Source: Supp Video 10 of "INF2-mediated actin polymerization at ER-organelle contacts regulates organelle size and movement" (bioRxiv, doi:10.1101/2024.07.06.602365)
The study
The authors use live Airyscan confocal imaging of human U2OS cells to ask how INF2, a formin that polymerises actin and has an isoform anchored to the endoplasmic reticulum (INF2-ER), relates to the shape and movement of mitochondria, endosomes and lysosomes.

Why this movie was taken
It is the mitochondrial part of a test of extra INF2 activity. Wild-type U2OS cells were labelled with MitoTracker Deep Red; only this channel is shown, in greyscale, so bright structures are mitochondria. Four panels, a different cell in each: top left, control (GFP only); top right, wild-type GFP-INF2-ER; bottom left, GFP-INF2-ER(A149D), a mutant that lacks autoinhibition and so is overactive; bottom right, the same mutant after 15-30 min in 1 µM latrunculin B (LatB), which causes loss of actin filaments, before filming. The printed clock runs from 0 to 314.47 s over 60 frames, about 5.3 s apart. Scale bar 10 µm.

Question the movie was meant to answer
Does mitochondrial movement differ between the four conditions, and if so, how?

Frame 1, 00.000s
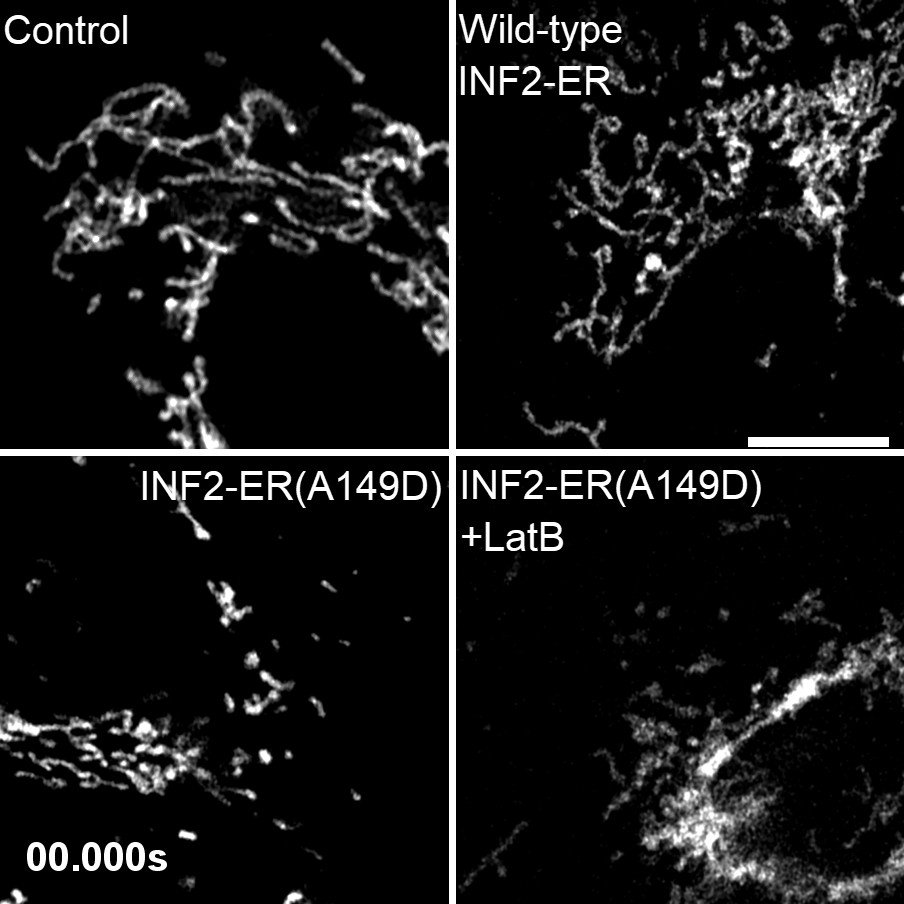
In these U2OS cells, mitochondria form a tubular network whose shape reflects the balance of fusion and fission. From other work, kinesin and dynein, coupled through Miro/TRAK adaptors, carry mitochondria along microtubules, while actin can tether them, push them or help divide them. INF2-ER sits on the ER, which touches mitochondria at many sites, and actin made there is known to promote Drp1-driven fission. The A149D mutation removes INF2's self-restraint, so actin assembly should be excessive; LatB sequesters actin monomers, testing whether any effect needs filaments.

At the start, the control cell keeps long, branched mitochondria curving around a dark area that is probably the nucleus. The cell with wild-type INF2-ER also holds long, winding tubules, densest beside its presumed nucleus, so extra autoinhibited formin has not obviously broken up the network. With A149D, mitochondria are mostly short rods and dots, some lined up in a bundle, consistent with more fission, although one cell cannot prove it. In the LatB-treated mutant cell, mitochondria crowd around the probable nucleus with scattered short or wavy pieces outside; weak, noisy signal makes their lengths hard to judge. Movement cannot be read yet: the coming frames must show whether overactive INF2 changes it and whether losing actin reverses that.

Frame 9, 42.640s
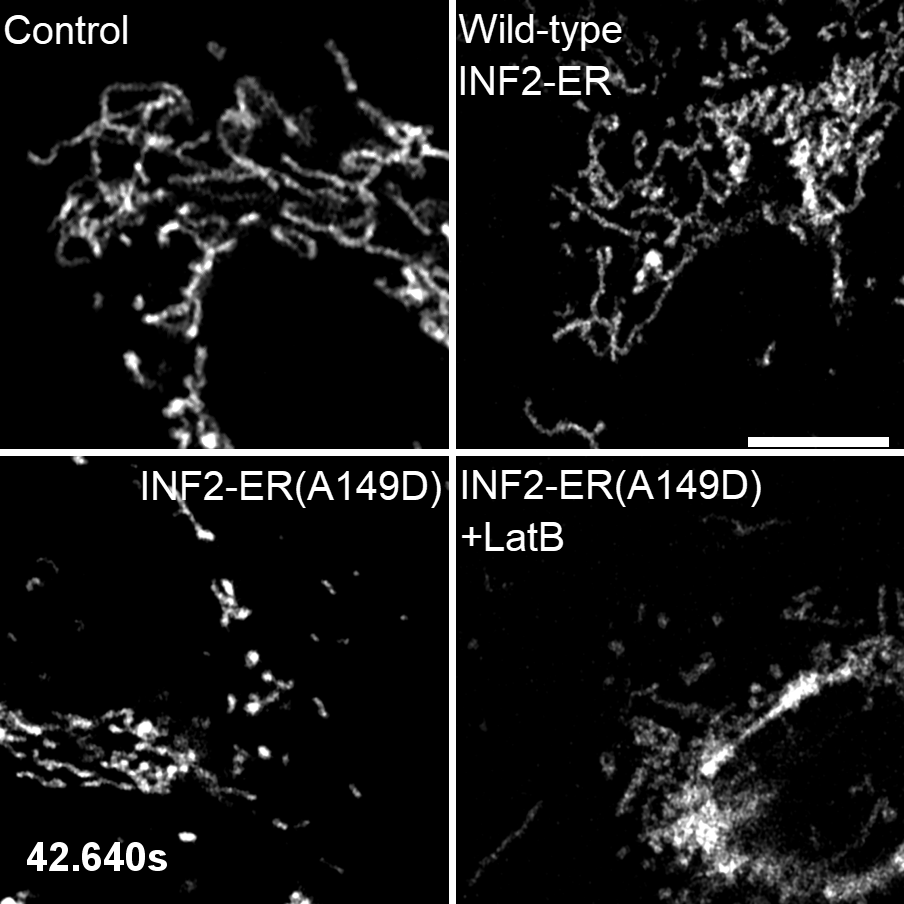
Over these 43 s, the control cell's mitochondria keep remodelling. Tubules slide and bend, a side branch on the tubule bordering the presumed nucleus reaches outward to form a small triangle, and a loop takes shape in the cluster farther out. This is probably motor pulling on microtubules plus tubule flexing; crossings alone cannot prove fusion. Wild-type INF2-ER mitochondria also shift and flex, more modestly, while the network keeps its layout.

The A149D mitochondria are strikingly still: most isolated rods and dots hold their places, and the bundle only wriggles. Being short evidently does not make them mobile, so excess actin may be caging or tethering them, although damaged transport or sparse microtubule contact could look similar.

With LatB, outlying mitochondria of the mutant cell change position and shape, and the long thin one far from the nucleus shifts along its length, while the bright perinuclear mass stays put. This hints that the restraint needs actin filaments, but noise and possible focus changes make it provisional.

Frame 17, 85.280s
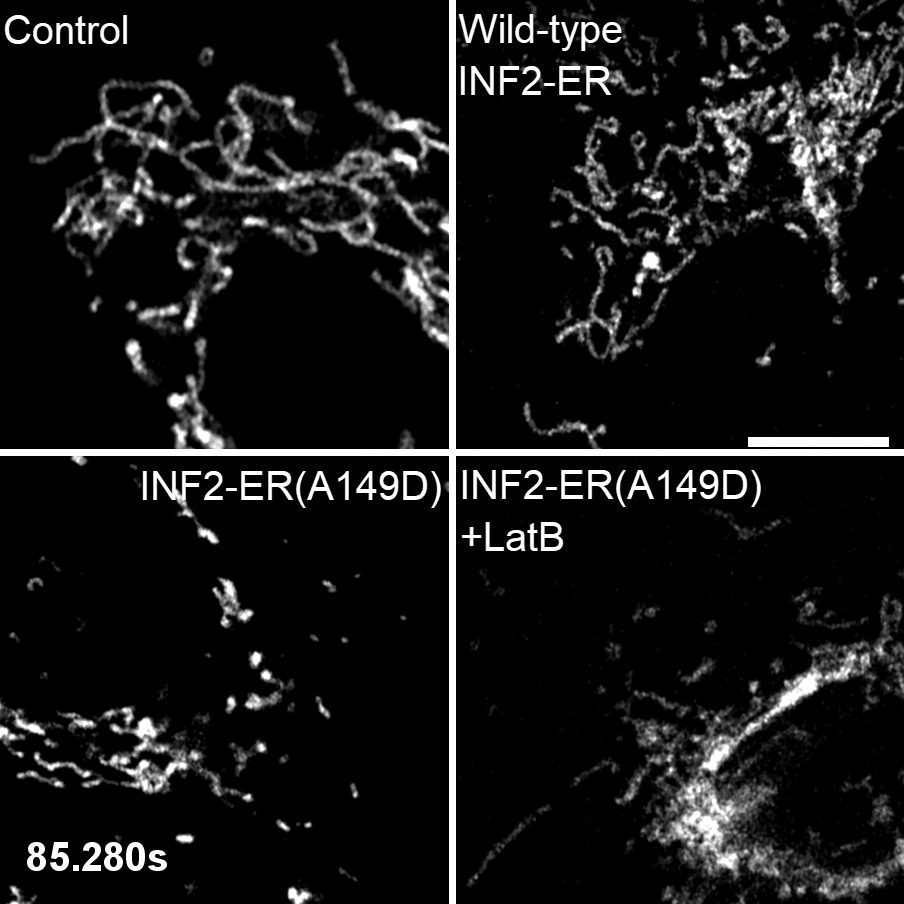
The contrast between cells holds, and the LatB-treated mutant cell shows a whole mitochondrion travelling. Its long outlying mitochondrion slides about 1 µm outward along its own axis until about 69 s, then about as far back toward the perinuclear mass. Both ends move together and its length stays near 8 µm, which fits opposing motors on one microtubule better than stretching or defocus. A curled neighbour between it and the mass, ring-shaped at first, uncurls into an arch whose tip points at the long one's inner end, so the gap between them shrinks from roughly 5 to 2 µm.

In the A149D cell without LatB, the isolated rods and dots still barely travel; change is limited to local bending and regrouping at the bundle's end, so they seem restrained rather than rigid.

Control mitochondria stay dynamic: the triangle beside the presumed nucleus opens, a neighbouring tubule curls into a hook, and parallel tubules draw together into a long strand. Whether any of these contacts are fusion or division is unresolved. Wild-type INF2-ER mitochondria flex and form a small loop in an outlying branch, so added autoinhibited formin does not freeze the network.

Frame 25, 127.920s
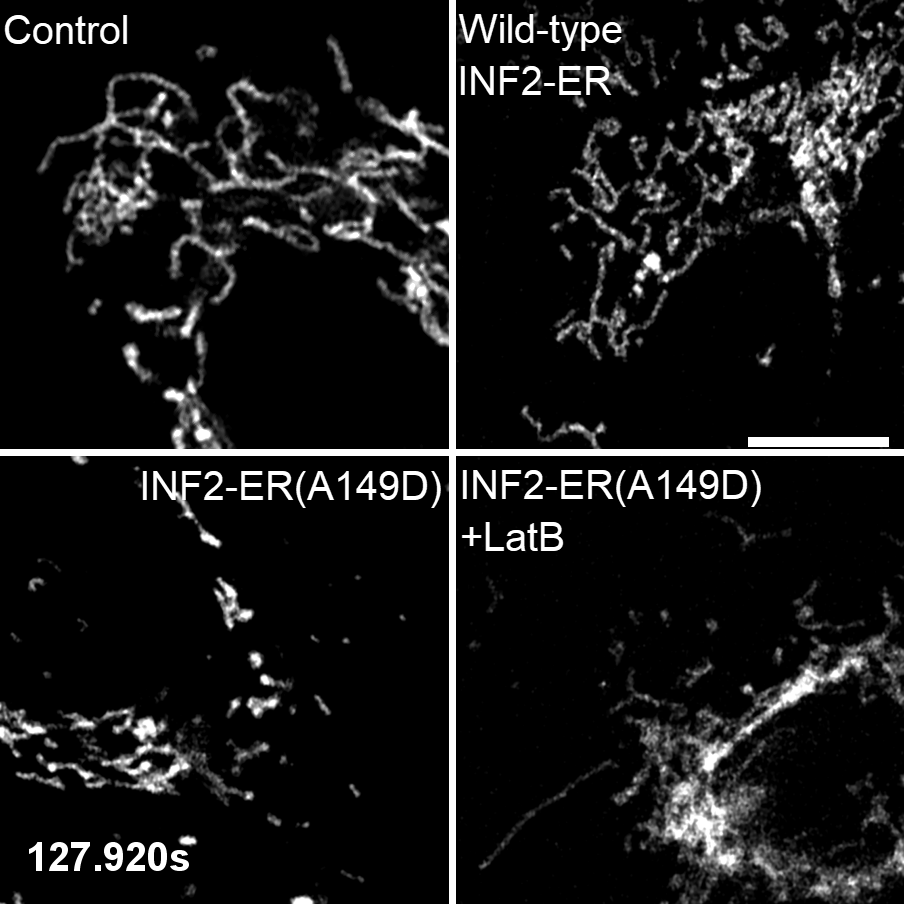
Two mitochondria in the LatB-treated mutant cell appear to fuse end to end. The long outlying one draws its far end inward by about 1.7 µm while its inner end closes on the tip of the neighbour that uncurled earlier; a narrow gap persists to about 123 s, and at 128 s they form one unbroken tubule about 12 µm long. Motors moving both along a shared microtubule probably brought the tips together. Exchange of matrix is not shown, so close end-to-end contact would look the same. The loop at the edge of the perinuclear mass also opens.

Control mitochondria keep reshaping quickly. Beside the presumed nucleus, a small loop opens into an arch while the tubule below curls into a second hook, leaving a gap between itself and the rod it had seemed to join. That could be division, but loss of contact or focus would look the same. The long strand briefly reaches the outlying cluster, then is separate again, so such contacts need not be lasting fusion.

Wild-type INF2-ER mitochondria remain flexible: the outlying loop opens and the hook above it straightens, within a largely unchanged layout. A149D rods and dots without LatB again mostly hold position, which fits actin-dependent restraint, still from one cell.

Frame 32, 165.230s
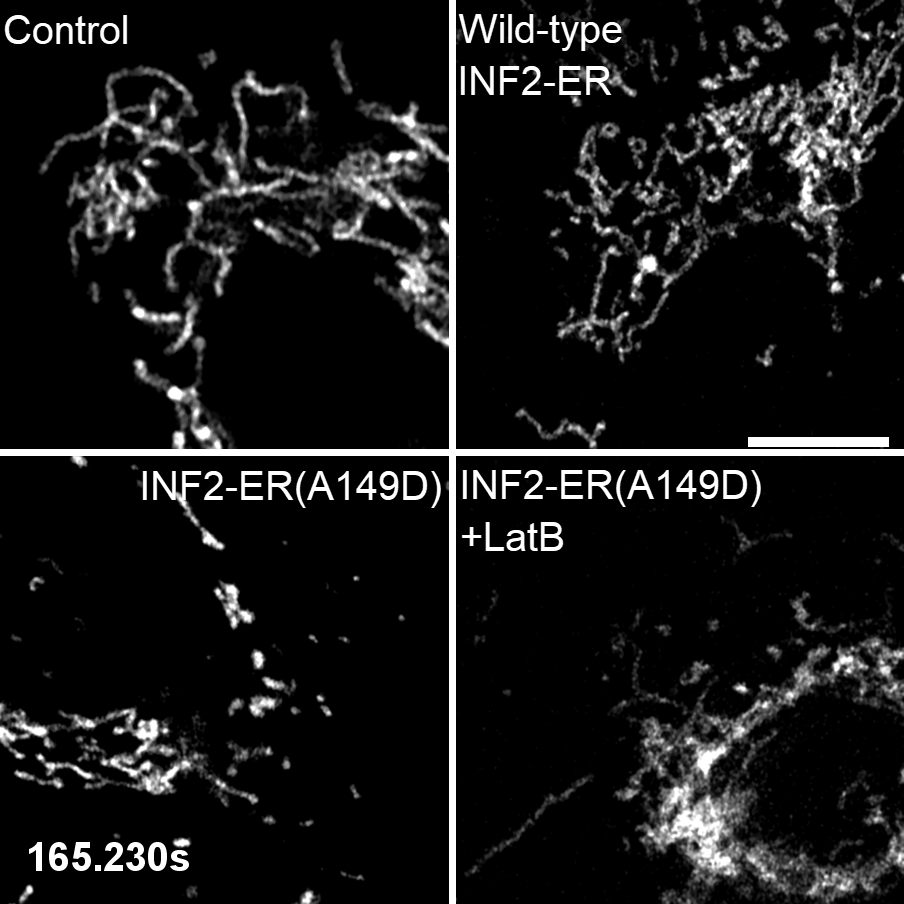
The A149D cell without LatB gives a candidate division. An isolated rod beyond the bundle narrows near one end at about 140-150 s and is two pieces by 165 s, which lie almost touching. That fits Drp1-type scission whose products cannot move apart, although a waist slipping out of focus would look the same. Other rods and dots hold their places, with one thin tubule at the bundle's end becoming more distinct.

In the LatB-treated mutant cell, the joined long mitochondrion slides outward along its own axis, both ends moving the same way by about 1-2 µm. Because the two parts travel as one unbroken tubule, true fusion becomes more likely than overlap, and kinesin probably now outpulls dynein. The bright perinuclear strand also loosens and dims, but a focus change could contribute.

Control mitochondria keep reshaping. The ring beside the long strand closes up, the tubule above arches outward, and the second hook shortens into a wavy stub. The strand's end reaches the top of the hooked tubules, but fusion is unproven. Wild-type INF2-ER mitochondria flex around a largely stable layout.

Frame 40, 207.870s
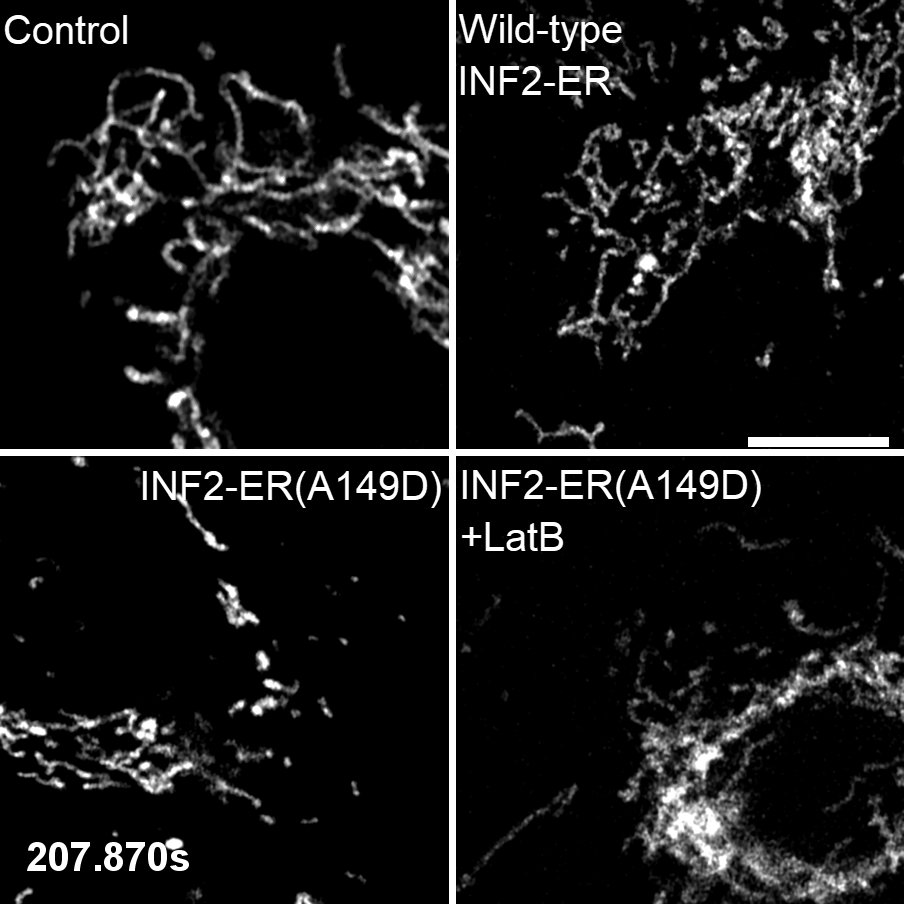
The LatB-treated mutant cell's joined long mitochondrion continues outward by roughly another micrometre at both extremities, and its inner end starts to fold back on itself at about 180 s, forming a hairpin by 208 s. Sustained directed travel supports motor transport, probably by kinesin, over random jiggling. The fold forms while the organelle is still moving outward, so a motor may be pulling the inner tip back along the organelle's own side, or the inner end may buckle against a tether. A hooked mitochondrion near the perinuclear mass opens into a smooth arc.

In the control cell, a short rod that touched a bright node beside the presumed nucleus at about 155-165 s has separated by about 190 s and stays apart. Rod and node were also apart at about 85-130 s, so a passing touch is more likely than fusion followed by scission. Nearby, a hooked tubule tightens into a curl, and short pieces along the presumed nuclear border line up end to end into a longer wavy strand, possibly a step toward fusion.

A149D rods and dots without LatB still keep their positions, while the bundle only flexes. Wild-type INF2-ER mitochondria bend locally within a stable layout.

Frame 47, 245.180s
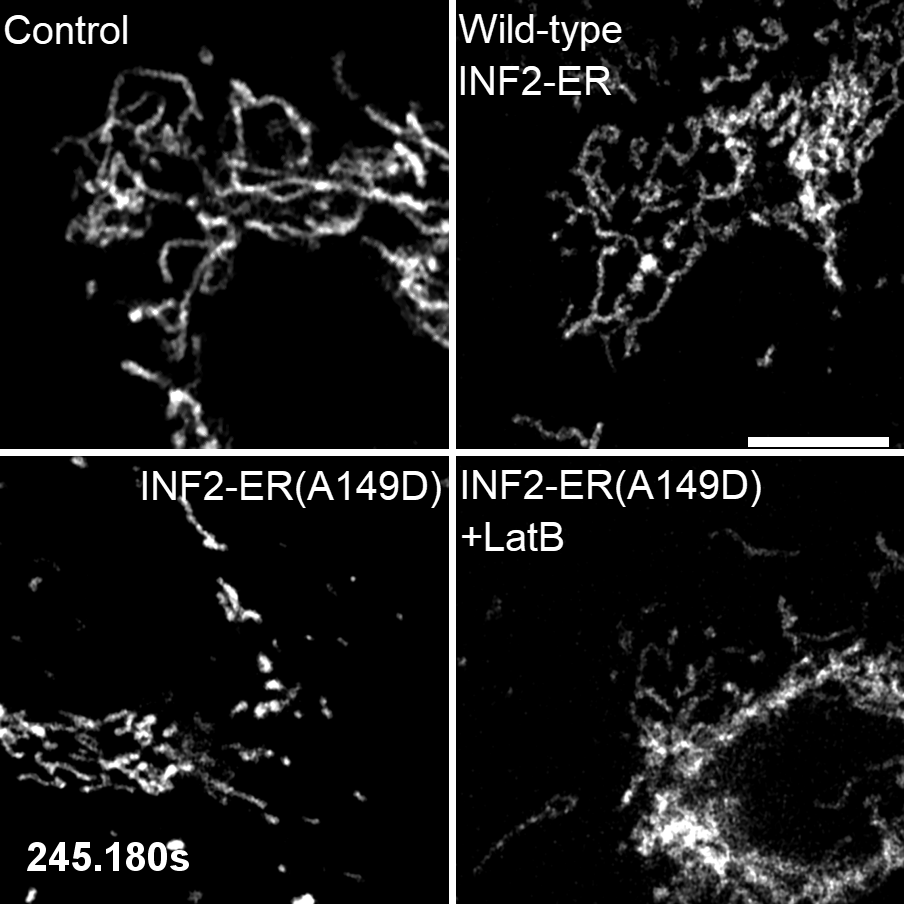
The LatB-treated mutant cell's long mitochondrion ends its outward run: between about 229 and 245 s its far end draws back toward the perinuclear mass by roughly 1.5 µm, and the folded inner end closes into a small loop. Dynein may have regained the upper hand. Because the inner end was already folded before the far end retracted, slack pushed from behind did not start the bend, though it may have helped close the loop. Nearby, the smooth arc bends into a sharp corner.

A wild-type INF2-ER mitochondrion at the outer edge of the network thins into a thread about 3 µm long at 245 s, its tip reaching about 1.3 µm farther than one frame earlier. Such a fast, narrow extension fits a motor drawing out a membrane tubule, so added autoinhibited formin does not prevent it.

Control pieces along the presumed nuclear border become one continuous strand by about 235 s, which could be fusion but does not show shared matrix. The tight curl reopens into a hook, and the short rod reaches its node again, so their contact makes and breaks repeatedly. A149D mitochondria without LatB largely hold position; a thin tubule at the bundle's end advances by only about 0.5 µm, so restraint is strong but not absolute.

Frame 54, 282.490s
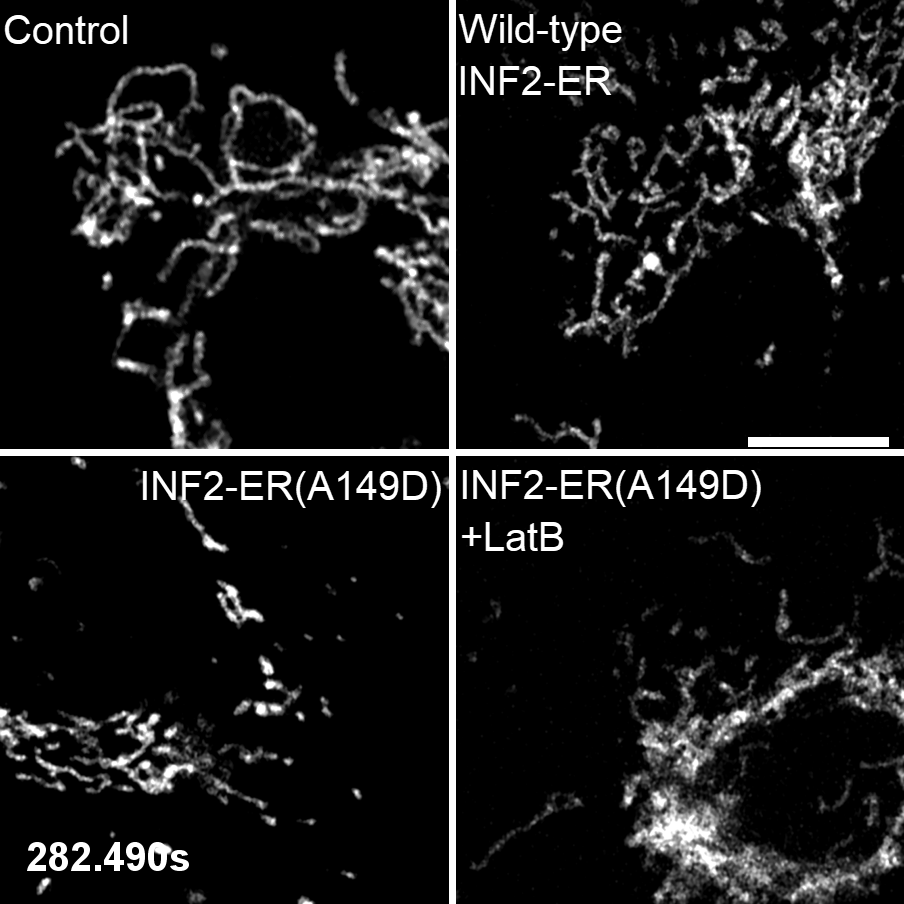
A control mitochondrion appears to send out a fine tubule. Between about 277 and 282 s, a thin bridge some 3 µm long joins the outer tips of two rods beside the presumed nucleus. Its appearance within one frame interval fits a kinesin drawing out a narrow membrane tube at about 0.5 µm/s or faster, as in KIF5B-driven dynamic tubulation (PMC7478960), although a tubule entering focus is possible. Nearby, the large arch closes into a ring. The strand along the presumed nuclear border looks separated from about 256 s, but the whole control view changes abruptly at that moment, probably a focus shift, so neither fusion before it nor division at it can be judged.

The wild-type INF2-ER thread shortens again over the next two frames, consistent with membrane tension pulling it back; other tubules bend and locally lose contact within a stable layout.

In the LatB-treated mutant cell, the most distant wavy mitochondrion slides about 2 µm along its axis, showing that travel is not confined to one organelle; the long one's end loop flattens while its far end nearly holds. A149D mitochondria without LatB stay in place, apart from one pair opening into a tiny ring.

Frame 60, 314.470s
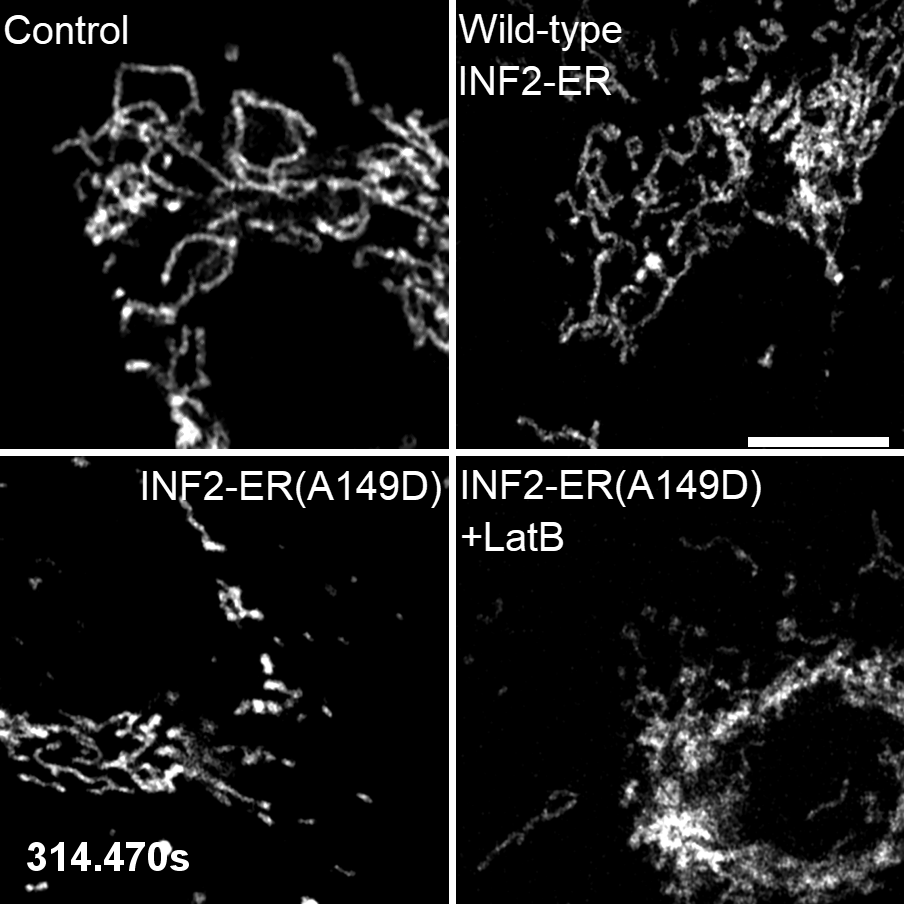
The control cell's fine tubule now proves short-lived. At about 288 s it is nearly 4 µm long and runs past the lower rod's tip, so it probably grew from the upper rod and crossed the lower one without fusing. By 298 s only a stub hangs from the upper rod, and this is nearly gone by the end. Lost motor grip followed by membrane-tension recoil fits, though breakage or defocus could contribute. The upper rod meanwhile joins end to end with the wavy tubule toward the hook, and the hook reopens into a broad arc.

In the LatB-treated cell, the long mitochondrion's end loop reopens, and the angular mitochondrion beside the mass comes apart into separate pieces at about 309-314 s, a possible division or a partial loss of focus. Wild-type INF2-ER tubules curve into a small ring within a stable layout. A149D rods without LatB mostly pivot in place.

Overall, over 43 s intervals about 40% of control mitochondrial segments shifted more than 0.5 µm, against 10% with wild-type INF2-ER, 1% with A149D and about 40% of outlying ones with A149D plus LatB. This is consistent with excess filaments hindering transport. One cell per condition, and no LatB-treated control, leaves it suggestive; LatB also removes actin not made by INF2.

